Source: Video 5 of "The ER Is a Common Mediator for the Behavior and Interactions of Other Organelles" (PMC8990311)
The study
The authors image living Arabidopsis cells carrying fluorescent proteins targeted to different organelles, and ask how chloroplasts, mitochondria, peroxisomes and the endoplasmic reticulum are placed and move relative to each other, in normal and stressed conditions.

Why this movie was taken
It tests whether organelle shape matters. It shows a hypocotyl cell of a non-stressed double transgenic apm1 (drp3a) mutant, in which impaired fission leaves both peroxisomes and mitochondria abnormally elongated. Green: GFP in peroxisomes. Yellow: YFP in mitochondria. Blue: chlorophyll autofluorescence of chloroplasts. The red signal at the cell edges is not explained. Single-panel confocal time lapse; the methods give about 1.9 s per frame, but no clock is printed and the stated 1:05 min is probably playback time. Scale bar 10 µm.

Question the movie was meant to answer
How do tubular peroxisomes and tubular mitochondria move and change shape, and how are they positioned relative to each other over time?

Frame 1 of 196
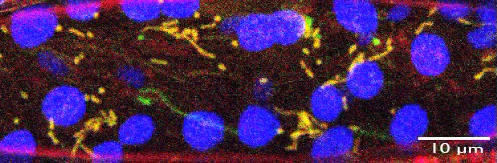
This hypocotyl cell packs its organelles into a thin layer of cytoplasm between the wall and a vacuole that, in such cells, fills most of the volume. In plant cells generally, myosin motors on actin carry mitochondria and peroxisomes through this layer, the ER accompanies them, and the larger chloroplasts move little. The dynamin-related protein DRP3A normally helps cut both mitochondria and peroxisomes. With DRP3A defective in apm1, membrane that extends is not efficiently divided, so the movie can ask whether long organelles still travel, change shape and associate as compact ones do.

At this moment both organelles show the fission defect, but unevenly. Mitochondria carrying YFP form wormlike tubules and tangled clusters, alongside short pieces, so some division probably persists, perhaps through DRP3B, which overlaps with DRP3A in mitochondrial fission [PMC5666842]. One GFP-labelled peroxisome has a compact body and a thin, hooked tail that runs about 17 µm, across one chloroplast and up to the next. A second, fainter peroxisomal tubule, at least 5 µm long, lies between two other lower chloroplasts, while several peroxisomes remain rounded. Several mitochondria lie along chloroplast margins, including the pair in the close-up, where one tubule appears to bridge the gap between them. This closeness could reflect tethering or simply crowding in thin cytoplasm; a single frame cannot distinguish them, but whether the contacts persist as organelles move will help.

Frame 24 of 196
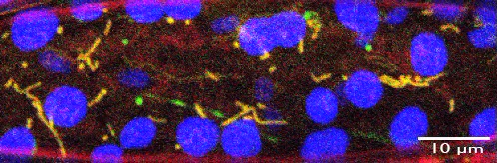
Losing efficient fission has not stopped the mitochondria from moving: over roughly 45 s they repeatedly switch between tangles and long, straight tubules. The tangle between the lower chloroplasts slides across the face of its neighbour and is drawn into a strand spanning two chloroplasts. Within about 15 s this strand resolves into several tubules lying side by side, then breaks up and clears both chloroplasts, so it was a bundle rather than one very long mitochondrion. A second cluster travels in from the upper left, meets the bundle and remains as a bent tubule above the same chloroplasts; the lower-left tangle also straightens. This probably reflects myosin pulling along actin, with coiling when tension drops. The two chloroplasts crossed shift about 1–2 µm the same way, perhaps carried by the same flow.

The tailed peroxisome behaves differently. Its round body stays nearly in place while the tail loses its hook and becomes beaded, with two thicker segments joined by faint stretches; a dim distal part still lies about 19 µm from the body. Matrix GFP may be pooling between constrictions, but separation is not established.

Mitochondria have largely left the chloroplast pair they seemed to bridge, arguing against a lasting tether there; a round peroxisome remains beside an upper chloroplast.

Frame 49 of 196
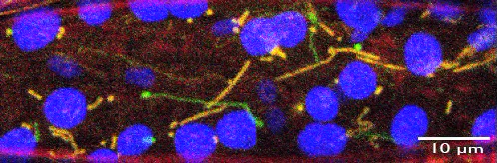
The stretched peroxisome probably stays one organelle. Over about 48 s its swellings slide outward along the tail until they lie beyond the chloroplast, then even out into a smooth tubule, so the earlier unevenness was probably matrix moving through a continuous lumen rather than the start of separation. The tail is not lengthening: its far end stays about 20 µm from the body for most of the interval, then swings around a chloroplast and draws in, leaving the organelle about 18 µm long. Its body shifts only about 1 µm, as if both ends were held while matrix redistributed. In other apm1 cells such tubules lie in ER-lined channels [PMC3721060], so moving ER could supply the hold. A peroxisome beside the upper chloroplasts also extends a thin, roughly 5 µm tail.

Mitochondria move faster: one strand from the right advances at about 1 µm/s past a chloroplast and a nearly fixed round peroxisome, while another tubule straightens, then crumples.

Two mitochondrial tubules meet the long peroxisome tail near its chloroplast and still cross it about 15 s later, although one has slid past. A shared actin track or brief adhesion could explain this; overlap alone does not show tethering.

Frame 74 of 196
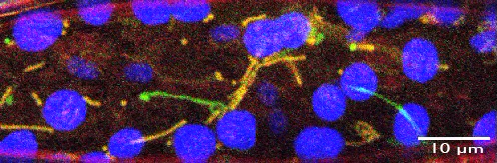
Peroxisome tubules prove reversible as well as extensible. Over about 48 s, the long peroxisome's reach shortens from roughly 18 to 12 µm and leaves the chloroplast it curved around, while its body stays nearly fixed. Part of this is retraction, probably because pulling at the tip weakened and membrane tension drew it back; in the last 15 s the end also doubles back on itself into a short fold. The upper peroxisome's thin tail swings against a chloroplast and stays along its margin, partly hidden by mitochondria. Near the lower right, another peroxisome does the opposite: with one end nearly stationary, its tip advances at about 0.8 µm/s until it spans two chloroplasts, a speed suggesting motor-driven pulling rather than slow growth.

Mitochondrial tubules gather side by side into a strand where the retracting tail ends. A shared actin bundle or narrow cytoplasmic strand could align them without tethering. Yet motion is not uniform: one mitochondrial tangle stays coiled, and a short mitochondrion on each side of the left chloroplast keeps its place throughout. These are better candidates for lasting attachment, though confinement could also hold them there.

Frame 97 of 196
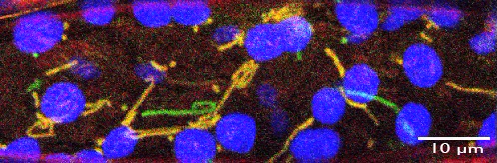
The long peroxisome's anchor proves temporary, and its two ends appear to trade places. Over about 44 s its fold opens into a clear hairpin; the previously stationary body then loses its swelling and slides about 7 µm inward at roughly 0.6 µm/s, while the folded-back tip slides outward about as fast along a new line. The membrane seems to run around the bend like a rope, apparently without being cut, so the former tip probably becomes the straight limb and the former body ends in the loop, although crossing limbs leave this uncertain. The pull has probably shifted to the tip, with matrix GFP redistributing through a continuous lumen. The peroxisome spanning two chloroplasts instead stays extended, suggesting sustained tension or attachment.

Mitochondria remodel more widely: the central strand reaches along the lower chloroplasts into an angular array, probably following branching actin bundles. At the left, a bent tubule crumples and a gap opens between upper and lower parts, from residual fission or separation of overlapping mitochondria.

One mitochondrion sweeps past the spanning peroxisome without dragging it, and another leaves a round peroxisome behind, so these contacts look transient. Of the two short mitochondria flanking the left chloroplast, one is overrun by an arriving tubule in the last 15 s; the other persists, keeping attachment there plausible.

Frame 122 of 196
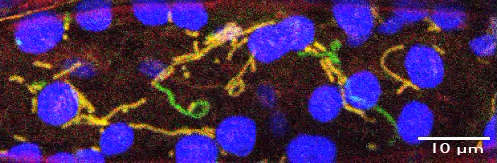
The long peroxisome now pivots instead of travelling. Over about 48 s its looped end drifts only about 2 µm while the opposite end buckles, then swings roughly 4 µm to meet the tip of a mitochondrial strand drawn out from the cluster beside the two-lobed upper chloroplast. That strand advances at about 0.3–0.5 µm/s, so both may have been guided to a common actin or ER route; the end-to-end contact is too recent to call tethering.

A round peroxisome that had stayed beside an upper chloroplast for about 3 min leaves at roughly 0.6 µm/s and joins irregular peroxisomes at the end of the two-lobed chloroplast, where they then mingle with mitochondria for about half a minute. Another round peroxisome runs more than 30 µm past several upper chloroplasts without settling. Long residence and fast travel thus alternate even in compact peroxisomes.

Mitochondria also regroup: the angular array opens, and tubules from the left chloroplast join up visually into a strand along the lower chloroplasts, by fusion or mere alignment.

The peroxisome spanning two chloroplasts bows and slides about 3 µm sideways off the lower one, its end dimming, so that contact was not a lasting anchor. In contrast, a mitochondrion stays curved around the upper one's margin throughout.

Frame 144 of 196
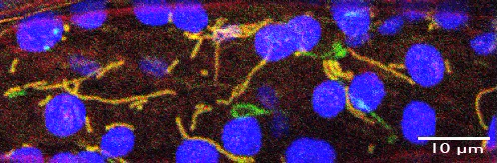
The end-to-end contact between the long peroxisome and the mitochondrial strand was transient. Within about 8 s they part; the mitochondria draw back toward their cluster, while the peroxisome coils into a ring. Over the last 20 s the ring flattens and moves about 6 µm (roughly 0.3 µm/s) to a lower chloroplast, probably pulled along actin or moving ER. A rounded peroxisome, if the same one throughout, travels about 18 µm at up to 1 µm/s, then settles on the upper-left chloroplast beside another, so shape may influence transport, though local tracks could explain the difference.

The strand along the lower chloroplasts also splits early, so its earlier joining was probably alignment rather than lasting fusion. Left mitochondria gather above their chloroplast, then open into a branched, ringlike array as that chloroplast shifts about 2 µm. A bar-shaped peroxisome stays against them and moves about 3 µm the same way; it has remained within about 1 µm of mitochondria for some 2 min, by shared track, crowding or tethering. A short mitochondrion newly crosses the left chloroplast, stops with one end at the margin and swings about that end, suggesting capture there. The peroxisome and curved mitochondrion at the right-hand chloroplast pair persist, keeping tethering plausible there.

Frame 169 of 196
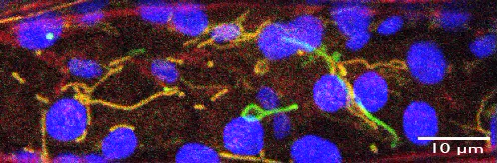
Both long peroxisomes now look held at one place and mobile elsewhere. Over about 48 s, one keeps its loop at a lower chloroplast while its free end reaches out in about 15 s to roughly 10–11 µm, then shortens to about 7 µm and thickens. That suggests pulling, followed by recoil that concentrates matrix GFP. At the right-hand chloroplast pair, peroxisomal signal becomes a line of about 20 µm, one tubule or several end to end, with its lower tip nearly fixed. The mitochondrial cluster straightens along it, probably on a shared actin bundle, although tethering could contribute.

An elongated peroxisome, if the same one throughout, crosses to the upper-left chloroplast at about 2 µm/s before slowing. A round peroxisome leaves that chloroplast at roughly 1.4 µm/s and stops by another. Elongation therefore does not preclude fast transport, weakening the earlier shape explanation and favouring local tracks or anchoring.

Elsewhere, a mitochondrial strand hooks at its end and is reduced to a small ring, while another slackens into waves.

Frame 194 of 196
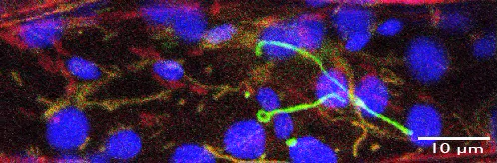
Two peroxisomal tubules now reach several chloroplasts at once. Over about 48 s, the right-hand line extends from roughly 22 to 27 µm at both ends: its upper end crosses a chloroplast and curls past its edge, while the lower tip, fixed at first, shifts to another chloroplast. The line dims almost to a break partway through and refills within about 8 s, which fits stretching of one continuous lumen, though two tubules end to end are not excluded. The looped peroxisome reaches the chloroplast pair within about 15 s, then bends over one member. Its loop tightens and leaves the lower chloroplast, probably because pulling draws membrane from the loop, so that attachment was temporary.

Mitochondria still cross the long peroxisome between the paired chloroplasts, but below it their tubules branch away, arguing against tethering along its whole length. At the left chloroplast, a flanking tubule withdraws while the short mitochondrion below it stays at the margin. Mitochondria blur across the field, so focus drift makes their apparent swelling unreliable.

Compact peroxisomes still travel: one hops and pauses, and another leaves the upper-left chloroplast after at least 1.5 min there, so tubules and round forms both alternate movement with holding.

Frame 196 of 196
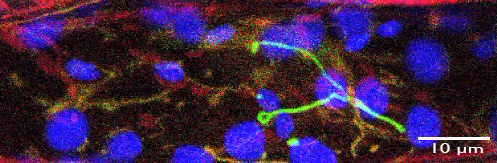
The long peroxisomal line now slides along its own axis rather than stretching. In about 4 s its lower tip pulls roughly 1 µm away from the chloroplast it had just reached, while its upper end advances nearly as far beyond another chloroplast, leaving the length at about 26 µm. Matching shifts suggest that a pull at the upper end, probably by myosin or moving ER, is passed along one tubule, and that the lower contact was weak. Yet the line dims almost to a break between the paired chloroplasts, so two tubules carried together remain possible. Beside this dim stretch the tip of the looped peroxisome creeps forward and meets the lower half. This plane cannot show joining, and photoconverted peroxisomal tubules in other apm1-allele plants intermingled without fusing [PMC3721060]. The upper end thickens to a short bar, but a dim junction does not establish fission.

The looped peroxisome keeps its ring nearly fixed. A small round peroxisome travels about 2 µm onto a nearby chloroplast, speeding up from about 0.3 to 0.7 µm/s; whether it will stay there is unknown.

Mitochondria barely change, and the short one at the left chloroplast remains. Impaired fission in this cell thus leaves organelles motile, with mostly temporary contacts and a few persistent ones that could reflect tethering or confinement.

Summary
In this hypocotyl cell, defective DRP3A leaves peroxisomes and mitochondria that can be drawn out without being efficiently divided, while slower chloroplasts act as partial obstacles and possible attachment sites. At about 1.9 s per frame, the movie covers roughly 6 min. During the first 1.5 min, mitochondria alternate between tangles and straight strands, while one long peroxisome with a near-stationary body keeps a reach of about 17–20 µm as swellings travel along it. By 2.3 min it has shortened and begun to fold; by 3 min its anchor has released and its two ends appear to have run past each other around the fold. It then pivots, coils and moves to a lower chloroplast (4.5 min). From about 5 min, peroxisomal signal threads between the right-hand chloroplast pair, reaching about 27 µm by 6.1 min as the looped peroxisome meets it there. The pattern suggests pulling, probably by myosin on actin or by moving ER, against temporary anchors, with recoil when tension falls. Mitochondrial strands form and separate repeatedly, often by alignment. Short mitochondria and round peroxisomes persist, so elongation is uneven.

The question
Partly answered. Tubular peroxisomes extend, retract, fold, bend and coil, often with one part held (frames 49–97, 122–169); late on, one line slides along its axis (194–196). Mitochondria straighten, crumple and branch (1–49, 97–144). Both therefore remain motile. Their mutual positions change: tubules cross, align and meet end to end, but most contacts end within seconds to tens of seconds (49, 122–144). Some last longer: a compact, bar-shaped peroxisome stays by mitochondria near the left chloroplast for over 2 min (74–155), and alignment persists between the right-hand chloroplast pair (153–196). Short mitochondria also linger at the left chloroplast, but not one throughout: those beside it early are joined or replaced by another that arrives near frame 135 and stays to the end. A round peroxisome stays beside an upper chloroplast for about 3 min, then leaves. Overlap cannot separate tethering from shared tracks or confinement. A non-mutant cell in the same study has mostly 1–2 µm organelles, but one cell of each, without matched contact times, cannot show what elongation changes, and late mitochondrial blur limits the ending.

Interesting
1. The long peroxisome curls one end into a loop that lasts, changing size, from about frame 97 to 196, and probably contains what had been the anchored body. It could be slack membrane, or membrane wrapped around ER or actin; tubular peroxisomes in other apm1 cells can wrap around ER bodies [PMC3721060]. The loop is clear; its cause is uncertain. Imaging it with ER and actin markers, then applying latrunculin, would test this.

2. Thickenings move along the peroxisome and even out without separation (24–49), suggesting a continuous lumen where matrix protein redistributes. I am moderately confident. Photobleaching one segment, or photoactivating matrix GFP at one end, would test continuity and show whether constrictions slow exchange.

3. By frames 194–196, two peroxisomal tubules converge at the right-hand chloroplast pair, where the longer line dims almost to a break. This could be a shared track, a common chloroplast or ER attachment site, or mere projection. Fusion is not shown and is unlikely: photoconverted drp3a tubules intermingled without exchanging matrix protein [PMC3721060]. I am confident they come close, but not that they touch, nor that the longer line is one organelle. Fast three-dimensional imaging, photoactivation of one tubule, and optical-tweezer pulling would distinguish lumen sharing, adhesion and chance overlap.

